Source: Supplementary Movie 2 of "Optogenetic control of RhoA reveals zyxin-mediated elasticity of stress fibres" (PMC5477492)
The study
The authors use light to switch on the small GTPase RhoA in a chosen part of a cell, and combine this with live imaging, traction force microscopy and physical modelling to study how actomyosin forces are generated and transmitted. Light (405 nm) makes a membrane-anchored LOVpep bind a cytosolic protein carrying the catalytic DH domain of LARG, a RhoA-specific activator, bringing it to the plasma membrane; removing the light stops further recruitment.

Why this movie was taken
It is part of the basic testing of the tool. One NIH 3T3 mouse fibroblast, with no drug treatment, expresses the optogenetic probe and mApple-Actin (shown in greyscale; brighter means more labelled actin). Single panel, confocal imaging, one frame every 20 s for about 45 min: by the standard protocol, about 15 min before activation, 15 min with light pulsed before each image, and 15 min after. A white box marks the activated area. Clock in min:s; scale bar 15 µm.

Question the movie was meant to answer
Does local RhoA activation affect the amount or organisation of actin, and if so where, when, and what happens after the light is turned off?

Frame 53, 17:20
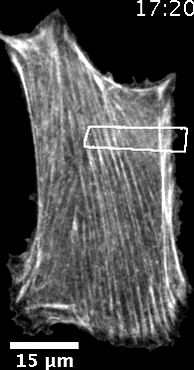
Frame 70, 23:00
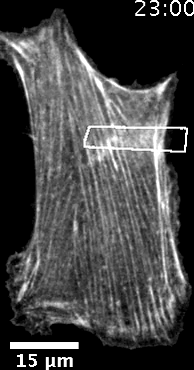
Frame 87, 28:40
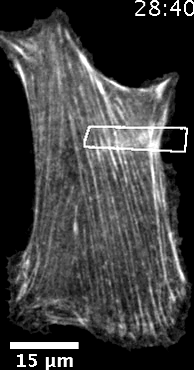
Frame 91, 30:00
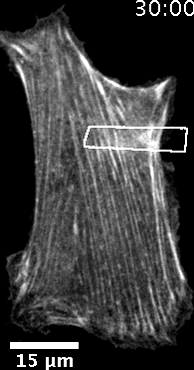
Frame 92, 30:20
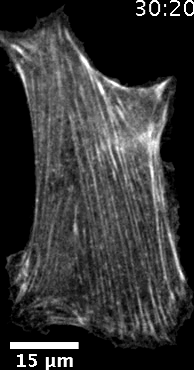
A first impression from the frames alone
Lit mesh densifies fairly evenly, shows two dense foci at its borders, then resolves into a single wedge at the lateral bundle. Seen: by 16:40-18:00 the lit mesh brightens fairly uniformly. By about 20:40-23:00 there are dense foci on both sides, one where the mesh meets the central fibres and one at the lateral bundle. The inner focus then weakens (24:20-28:40) while the bundle-side wedge grows to 30:00, although the light pattern does not change. Established: contractile actin networks can coarsen into clusters, with larger or better connected ones drawing in neighbours. Inference: two sites may compete for one pool of mesh or myosin, and the more yielding border (the movable edge) wins over the anchored fibres. Uneven probe or an independent change at the fibres could look the same.

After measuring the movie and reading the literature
Inner spot's fading is mostly bleaching, not competition
In one light-activated fibroblast, actin builds up on both sides of the lit strip and keeps building beside the movable cell edge, but the apparent fading of the inner side is mostly dye bleaching and small movements along the fibres, with no sign that the edge spot takes actin mesh from the inner one.

Limits first: there is one actin cell (1 of 1), myosin and probe were not labelled in it, and no second actin movie exists. Competition for a diffusing pool therefore cannot be tested.

When RhoA is switched on in a strip crossing central stress fibres, mesh and a bundle at the free edge, actin rises throughout the strip. The first reader saw an even rise, then two dense sites, then one, and proposed that the sites compete and the yielding edge wins.

The first two steps hold. Corrected for fading, inner, middle and bundle-side thirds all reach about 180 by 18:40, and bright patches appear at the inner fibres and the bundle by 20-23 min. The wedge beside the bundle really keeps growing, by 20-23% from frame 67 to 91 after correction.

The third step does not hold within the strip. The whole cell dims to 0.73. Raw, the inner strip loses 10%; with any of four corrections it gains 1-4%. Against this, fibre segments just below the box do decline by 5-8%. One of them slides along its fibre towards the box, as the published axial inflow predicts, but some true loss is possible. With the box gone both sites are still visible.

Transfer of mesh fails too. Speeds between the sites are near zero, where an imposed 0.10 um/min shift was read as 0.05-0.13. The sites rise together (r 0.84), though frame differences correlate weakly (0.25).

The late wedge is probably gathered on its own side. In light the cell edge retreats at 0.22 um/min in the strip, against 0.03 before light and far below, and neighbouring mesh moves with the bundle but not a few um further in. Mesh plus bundle signal changes by -0.7 to +6.8% after frame 67 while mesh width drops from 31 to 24 px. A complication: the bundle's inner strand was already peeling inward before light, at about 0.12 um/min; the outer strand and edge were not. Edge thickening cannot be excluded in one plane.

None of 3 comparable movies shows a two-to-one switch, but none labels actin and the myosin movie saturates. Probe recruitment in another cell is nearly steady, apart from one end.

Figure 1e shows both bright sites at 30 min and 1g averages them. Boundary-steered contraction is known in reconstituted gels. What remains is a one-cell sideways edge displacement in a paper that says transverse deformation was never seen; its driver is untested.

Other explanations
1) Competition for one mesh pool (first reader), about 5%. Predicts inner loss in the strip, inner-to-wedge movement and anticorrelation. Found: no corrected loss in the strip; mesh flow at x119-139 about 0 within error, where an imposed +0.10 um/min shift was recovered as 0.05-0.13; inner and wedge time courses f63-91 correlate positively, r 0.84, but frame-to-frame differences only r 0.25, so shared trend dominates. Against my view: the below-box decline of 5-8% coincides with wedge growth. Competition for a diffusing pool (monomer, myosin, formin) is untested.
2) Probe shifting toward the bundle, about 10%: probe not imaged in this cell. In 1 of 1 probe cell four of five segments stay within about 5% from 20 s on, but one end segment declines 1.29 to 1.07.
3) Local disassembly at the inner segments below the box, about 25% as a minor contributor: compatible with the 5-8% decline.
4) Thickening of the pulled-in edge mimicking density, about 25%: untestable in one plane.
5) Gel coarsening with merging clusters, about 5%: no merging seen.
6) Bundle motion as continuation of pre-light peeling, about 15% for a substantial share: see; does not explain the outer edge.

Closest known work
Nearest in experiment: PMC5477492 (source, opened): same cell, local actin rise and axial flow; does not divide the strip.
Nearest in principle: PMC5067607, Boundaries steer the contraction of active gels (opened, passages): in light-activated reconstituted actomyosin, force imbalance at a boundary makes nearby material move first, anisotropic attachment shapes contraction, and short filaments give clusters that fuse. Differs: cell-free, no turnover, no RhoA.
PMC5309899 (opened, passages): local RhoA GEF recruitment moves cell boundaries in the lit area in MDCK monolayers; no actin strip profile.
PMC9989885 (opened, passages): optogenetic activation, forces and cell size; no local foci in passages read.
PMC8391736 (abstract only): invaginated edge arcs.
Left as new: only a one-cell description of sideways gathering against a free-edge bundle.

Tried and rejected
Four corrections plus none: only the uncorrected trace shows the inner strip fading. Drift, duplicates and saturation checked. One automatic "focus" at x158 faded only because the bundle moved away. Bundle tracker before light jumps between two strands (169 to 161, slope -0.18); resolved by peak listing and kymograph. Edge tracking hit the box outline in a check and jumped to inner fibres in Movie 3; not used. First budget figure (+6%) depended on window and correction; replaced by the range -0.7 to +6.8%. Searches found no report of a two-to-one pattern in a lit strip.

